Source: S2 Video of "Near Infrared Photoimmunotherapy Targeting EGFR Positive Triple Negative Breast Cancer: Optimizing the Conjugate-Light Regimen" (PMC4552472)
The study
The authors test a light-activated treatment on two human triple-negative breast cancer cell lines, MDAMB231 (moderate EGFR) and MDAMB468 (high EGFR), in culture and as tumours in mice. The agent is cetuximab, an antibody against EGFR, coupled to the water-soluble photosensitizer dye IR700, which is excited by near infrared light of about 690 nm.

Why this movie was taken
It is the MDAMB468 half of a pair; S1 Video shows MDAMB231. Live cells on a cover-glass-bottomed dish were incubated with the conjugate (10 µg/ml, 6 h, 37°C, per the methods), washed, exposed to 2 J/cm2 of excitation light and filmed by time-lapse on an Olympus BX61 microscope. There is a single panel. The supplied frames are greyscale with a relief, DIC-like look (the mode is not named in the text) and show no colour marker, so IR700 signal is not visible in them. Frame interval, total duration and scale are not stated, and no clock or scale bar is printed. Many frames are repeats (about 399 distinct of 1594).

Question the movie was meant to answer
Does the appearance of conjugate-treated MDAMB468 cells change after light exposure and, if so, how, when and in how many cells?

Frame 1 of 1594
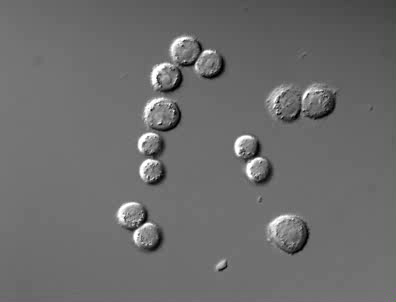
These MDAMB468 breast cancer cells display large numbers of EGFR molecules on their plasma membranes, and the receptors have been loaded with cetuximab-IR700. EGFR normally relays growth signals and is recycled or degraded through endosomes. After six hours at 37°C, the conjugate is therefore probably split between the cell surface and endosomes or lysosomes, although nothing here reveals where it is. Near infrared light should excite the dye only where the antibody has carried it. In other work on this therapy, the resulting damage makes the membrane leaky, so that water enters, the cell swells and blebs, and it bursts. The experiment asks whether that happens here.

For now all thirteen cells look intact. Each has a smooth, continuous outline and strong relief, as expected of a thick cell whose membrane still separates cytoplasm from medium. Refractile granules, probably vesicles or lipid droplets, ring a smoother central area in the larger cells that is likely the nucleus. The cells are rounded, singly or in short chains and pairs, with only a few showing a thin, ruffled or spiky fringe where they meet the glass. Rounding is common in this weakly spreading line, so it need not mean injury. No cell shows a large bleb, and the frame does not say whether the light has already been delivered.

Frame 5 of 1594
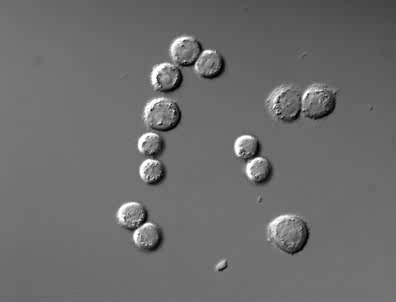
The cells have not visibly changed: all thirteen keep the same outline, size and granule pattern, and none has swollen or put out a bleb. Even the individual granules, and the thin fringes of the larger, better-attached cells, sit where they were. In living cytoplasm vesicles normally jostle and fringes ruffle within seconds to minutes, so such complete stillness suggests that little or no real time has passed. Since many frames in this file are repeats, these two may well be the same exposure.

The interval therefore gives a baseline rather than evidence that the cells resist treatment. It shows plasma membranes still holding cell volume steady, but cannot say whether the conjugate has been excited yet or whether damage too small to alter cell shape has begun.

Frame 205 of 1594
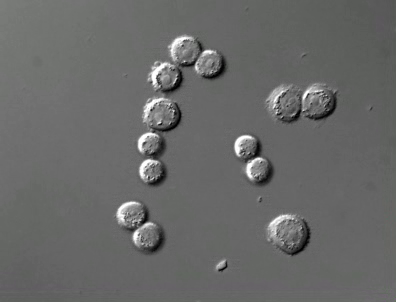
A few cells have begun to bleb at the surface, and the smaller, rounder cells may already be starting to swell. The third cell in the curved chain leads: a small bump on its outer edge is visible by about frame 50, others follow, and they grow for the rest of the interval. The large cell below it and the one above it show smaller bumps on the same side. A bleb forms where plasma membrane comes loose from the actin cortex, or the cortex weakens, and internal pressure pushes it outward. Damage from excited conjugate at EGFR would be a plausible cause, but rounded, weakly attached cells also bleb untreated, and the time of illumination is not shown.

The two small cells at the lower end of the chain and the lower cell of the lower pair are about 3–4% wider than at the start, a change close to the limit of measurement, while the third cell and the large one below it keep their width. In the lower pair, the upper cell's smooth cap has become clearer as its granules lie more to the other side, perhaps early fluid entry or just internal rearrangement. No cell has burst or flattened. If membranes are leaking, ion pumps and the cortex are probably still limiting the swelling.

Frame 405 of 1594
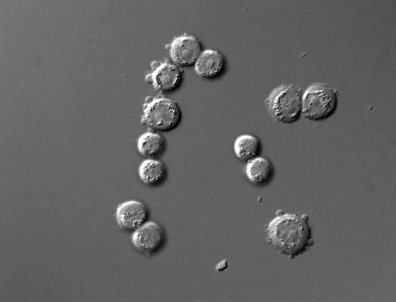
Injury is now spreading in two forms: four of the thirteen cells carry distinct blebs, while most of the small round cells swell as whole bodies. On the third chain cell the early bumps do not just grow: about midway, neighbouring bumps on its outer side join into larger smooth spheres, so membrane is coming off the cortex between sites as well as at them. Smaller blebs enlarge on its two larger neighbours. The large solitary cell, barely bumpy before, pushes out several around its margin, mostly late in the interval.

The blebs hold their sites without clear retraction. A healthy bleb usually stops expanding within about half a minute and is pulled back by a rebuilt actin cortex over the next minute or two [PMC4632591], so persistence favours injury, though without a clock this comparison is loose. Their granule-free contents suggest that fluid cytoplasm enters while organelles stay behind.

The third cell's body and that of the large cell below it have not widened, but the two small cells at the chain's lower end are about 6–7% wider than at the start and the lower cell of the lower pair about 11%. Ions and water are probably leaking into both kinds of cell. Where the cortex stays attached, the whole cell swells; where it lets go, the membrane blebs. None has burst.

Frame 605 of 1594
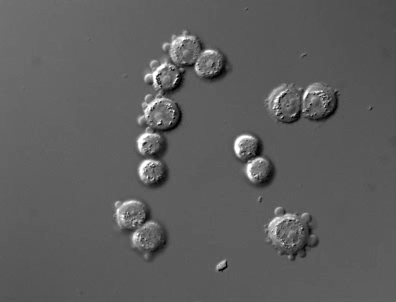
Fluid is probably still entering the injured cells, stored as blebs in the larger, better-spread cells and as whole-body swelling in the smaller, rounder ones. The large solitary cell's blebs grow at the same sites into broad, clear spheres, and the top chain cell follows. On the larger cell lower in the chain, two neighbouring bumps abruptly become one sphere a little after midway, as another strip of membrane between bleb sites lets go of the cortex.

Blebbing also spreads. The upper cell of the lower pair raises a distinct sphere about midway through, and the lower one bears a softer, out-of-focus bulge. The end cell beside the top chain cell begins a faint side bulge, bringing the likely count to seven of thirteen. In the side-by-side pair a small rounded bump sits in the cleft between the cells.

The two small cells at the chain's lower end are now about 11–12% wider than at the start with little sign of blebs on their free sides, and the small round pair is widening too, while the third cell's body and its large neighbour's stay the same. A smooth outline is therefore not a sign of escape. Apoptosis is less likely, since it typically brings shrinkage and restless, retracting blebs, but shape alone cannot exclude it. Nothing has burst.

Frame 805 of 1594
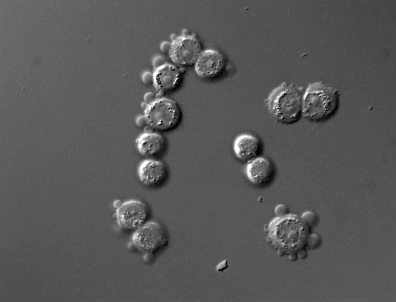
Membrane–cortex attachment is failing in sudden steps on top of slow fluid entry. On the solitary cell, one bleb abruptly enlarges as it takes over a faint, out-of-focus bulge beside it, early in the interval. The third chain cell's outer blebs also jump in size, about midway and again late. Each jump is over within a few exposures, too fast for the steady inflow that enlarges the other blebs, and fits membrane peeling off the cortex between neighbouring bulges. Fused blebs have been reported in this cell line after the same kind of treatment [PMC5732807].

Several blebs also become softer and fainter. Their contents may be diluting toward the refractive index of the medium, as leak-driven swelling would predict, though blebs rising out of focus would look similar.

The lower cell of the lower pair adds bulges on both sides, and the end cell's faint bulge enlarges, so at least seven of thirteen cells bleb. The left cell of the side-by-side pair raises a small rounded bleb as its fringe smooths. The two small cells at the chain's lower end are now about 17% wider than at the start and the lower cell of the small round pair about 12%, with no large blebs. No cell bursts, so the membranes still hold visibly, even if they are permeable to ions and water.

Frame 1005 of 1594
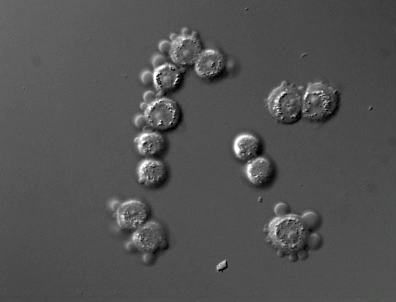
Cells that had been swelling as whole bodies now begin to bleb. The two small cells at the lower end of the chain, already about a sixth wider than at the start, give way locally: one develops a side bulge from early in the interval and the other a small bump low on its margin towards the end. Their membranes were therefore probably leaking long before the first large bleb, and the cortex held until the pressure, or its own weakening, passed a limit. In other work this cell line also gained about a third in volume before blebs formed [PMC5732807]. Differences in bound conjugate or cortex strength could set the delay; neither is visible here.

On the upper cell of the lower pair, the bleb is abruptly replaced, about midway, by a broader one lying out of focus, perhaps by joining a bulge at another height. The end cell's bulge enlarges, and the solitary cell's big blebs gain only a little.

The granules keep almost the same neighbours throughout, so vesicle transport may have slowed, though the unknown frame interval weakens that inference. With the small bleb on the left cell of the side-by-side pair, at least ten of thirteen cells now bleb. The small round pair has no distinct bleb but continues to widen, and no cell has burst.

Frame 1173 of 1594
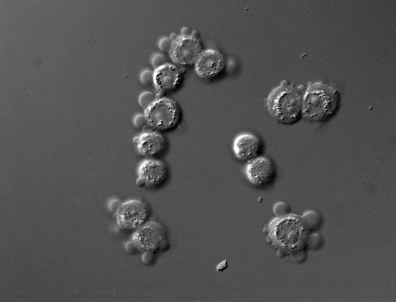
Neighbouring blebs are still joining, so membrane–cortex attachment goes on failing between sites as well as at them. On the larger cell lower in the chain, an upper bleb and its small neighbour stay separate until about midway, then become one broad sphere within a few exposures. Two blebs at the solitary cell's lower margin are likewise replaced by a single larger one at the very end of the interval. Both blebs belong to one continuous plasma membrane, so they can merge if the strip anchored between their necks peels away, without membrane fusion. Pressure equalising between them would favour the larger bleb, though one collapsing while the other grew could look similar.

The two small cells at the lower end of the chain carry distinct, slowly enlarging blebs while their bodies go on widening, so blebbing has not relieved the swelling. The small bleb on the left cell of the side-by-side pair and the one in the cleft also grow. The small round pair remains without a distinct bleb, but its lower cell is now nearly a fifth wider than at the start. No cell bursts, so even merged blebs still have enough intact membrane to hold their shape.

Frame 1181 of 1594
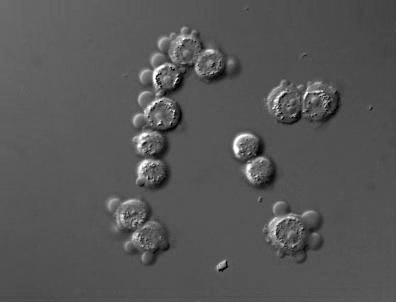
The cells have not visibly changed over this short interval, which spans only eight frames and perhaps two or three distinct exposures. The picture does brighten and shift by a fraction of a cell's edge here, so a pause in recording cannot be excluded, but no bleb alters across it. The blebs keep their size and position, including the merged sphere on the larger cell lower in the chain and the newly joined one at the solitary cell's lower margin. Both joined blebs are therefore at least briefly stable: their membrane neither tears nor is pulled back by a rebuilt cortex. With so little time sampled, this cannot show that water entry has stopped or that the swelling has reached a balance.

The side-by-side pair keeps its small rounded blebs along the upper margin and in the cleft. The left cell's belongs in the count, making at least ten affected cells. The small round pair still has no distinct bleb, and no cell has burst.

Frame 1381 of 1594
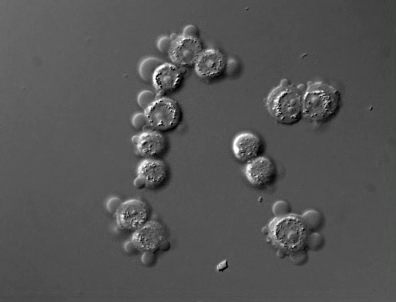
Membrane–cortex attachment is still failing between neighbouring blebs. On the top chain cell, small blebs at the crown are replaced by one larger sphere about midway. On the third chain cell, two large blebs stay separate until late in the interval, then a single, much broader one takes their place within about three exposures. Such an abrupt switch after long stability fits sudden peeling of the anchored strip between their necks, rather than gradual inflow. Peeling would let the contents pool and add the strip's membrane to the bleb, so the size jump need not mean a burst of water entry.

The third cell's body and its granule ring barely change, so the cortex there probably still holds the organelles back. Swelling elsewhere is slow: the lowest chain cell's bleb enlarges slightly, while most large blebs change little.

New sites still yield. A soft, out-of-focus bulge emerges beneath the right cell of the side-by-side pair from about midway, bringing the count to eleven of thirteen. Fainter defocused bulges form beside the lower cell of the small round pair; its upper neighbour has none. No cell has burst.

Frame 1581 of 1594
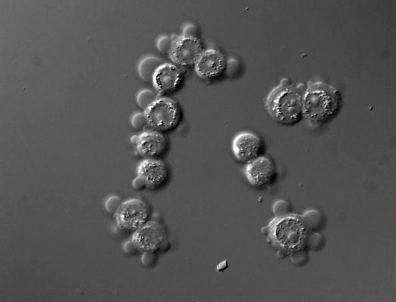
The blebbed cells have settled into a slow phase: existing blebs gain a little at most, and no two large blebs join. The third chain cell's merged bleb stays one sphere and widens only slightly, so the cortex is not drawing it back. The top chain cell's crown bleb extends outward in one small step late in the interval and softens, while a faint, defocused bulge on the inner side of the larger cell below the third becomes a little clearer. Water entry has probably slowed as pressure across the membrane falls, or the remaining cortex resists further peeling. Neither can be separated here.

Granule rings keep their arrangement, and no cell visibly bursts or collapses. Near the movie's end eleven of thirteen cells carry blebs, including both cells of the side-by-side pair, and the lower cell of the small round pair probably makes twelve as its defocused bulges become clearer. Its upper neighbour has no bleb but is at least a seventh wider than at the start. Every cell except the third and the large one below it has therefore changed body size, shape or both, and those two bleb strongly, so injury is general but takes different forms. Without a viability dye or an unilluminated control, this does not establish death or prove that light caused it.

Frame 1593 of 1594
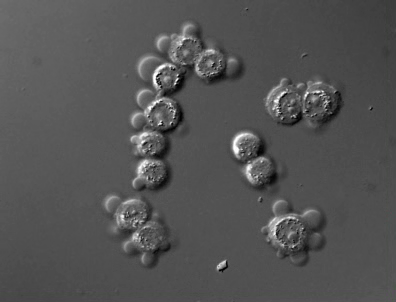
The cells did not visibly change over these last twelve frames, probably only about three distinct exposures. Every bleb keeps its size and place, including the third chain cell's merged sphere, and the granule rings stay put. The blebs' membrane is therefore still closed enough to hold a rounded shape, and no rebuilt cortex is pulling it back, but the stretch is too short to show that water entry has stopped.

The recording ends with eleven of thirteen cells carrying blebs, a probable twelfth in the lower cell of the small round pair, and one, its upper neighbour, swollen without a bleb. None has burst. Across the movie, the staggered onset, the early widening of the small round cells, the stepwise joining of blebs and the lack of clear retraction fit slow leakage with failing membrane–cortex attachment. Complete rupture, reported for this therapy in the same cell line [PMC5732807], is not seen here. Whether the blebbed cells are already dead, or would burst later, remains open.

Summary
MDAMB468 cells carry abundant EGFR, which brings cetuximab-IR700 to their surface. In other work on this line, near infrared excitation makes cells swell by about a third, bleb, fuse blebs and rupture [PMC5732807]. Here thirteen rounded cells begin intact (frames 1–5). The third chain cell bumps by about frame 50, and four cells bleb distinctly by 405, about seven by 605 and at least ten by 1005. The smaller, rounder cells also swell as whole bodies: the two at the chain's lower end widen by about 6–7% by 405 and 20% by 1005, mostly before they bleb, while the third cell and its large neighbour stay within about 4% and bleb instead. Blebs hold their sites without clear retraction, so no new cortex appears to pull them back, and granules stay in the cell bodies. Neighbouring blebs join in sudden steps throughout, near frames 316, 523, 667, 1105, 1174, 1276 and 1360, with further jumps in size near 715, 760 and 904. Growth is slow after 1381. No cell bursts. Real times are unknown because the frame interval is not given.

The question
The movie answers partly. Cell appearance clearly changes: smooth-edged cells (frame 1) acquire persistent, enlarging blebs (frames 405 and 1005), many of which merge (1181 and 1593), and small round cells widen. By the end eleven of thirteen cells bleb, the lower cell of the small round pair is a probable twelfth, and its upper neighbour is wider without a bleb. Onset is staggered, and blebs grow both slowly and in jumps. In the companion movie of treated MDAMB231 cells, with the same number of frames, three rounded cells measured widened by only about 2–5% and bleb little; that is a comparison between lines, not an untreated control. The movie cannot give the delay after light, since neither the illumination time nor the frame interval is shown. Without an unilluminated or conjugate-free control it cannot attribute the change to treatment, and without a viability dye it cannot show death.

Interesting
1. Small round cells swell as whole bodies, by about 14–28% in width by the end, whereas the third chain cell and its large neighbour bleb at nearly constant body width. A more firmly attached cortex in the small cells could spread the load. Confidence is high that they look wider, since debris and those two blebbing cells do not, and moderate for volume, as rising edges blur. Measure volume in 3D alongside a permeability dye.

2. Early blebs in the chain lie mainly on its outer, cell-free side, whereas the solitary cell blebs around much of its margin. Small blebs do appear in the gaps between chain cells from about frame 405, so contact gives at most partial protection, by reinforcing the cortex or limiting conjugate access. Confidence is low with so few cells. Image IR700 before light and actin during blebbing, comparing isolated with touching cells.

3. Neighbouring blebs abruptly become one sphere, repeatedly and on at least four cells, while granules stay behind. The anchored strip between them may peel away as a remaining cortex or cytoskeletal mesh retains organelles. Confidence is high for joining, low for mechanism. Film membrane, actin and ezrin markers at high speed, and vary membrane–cortex attachment.

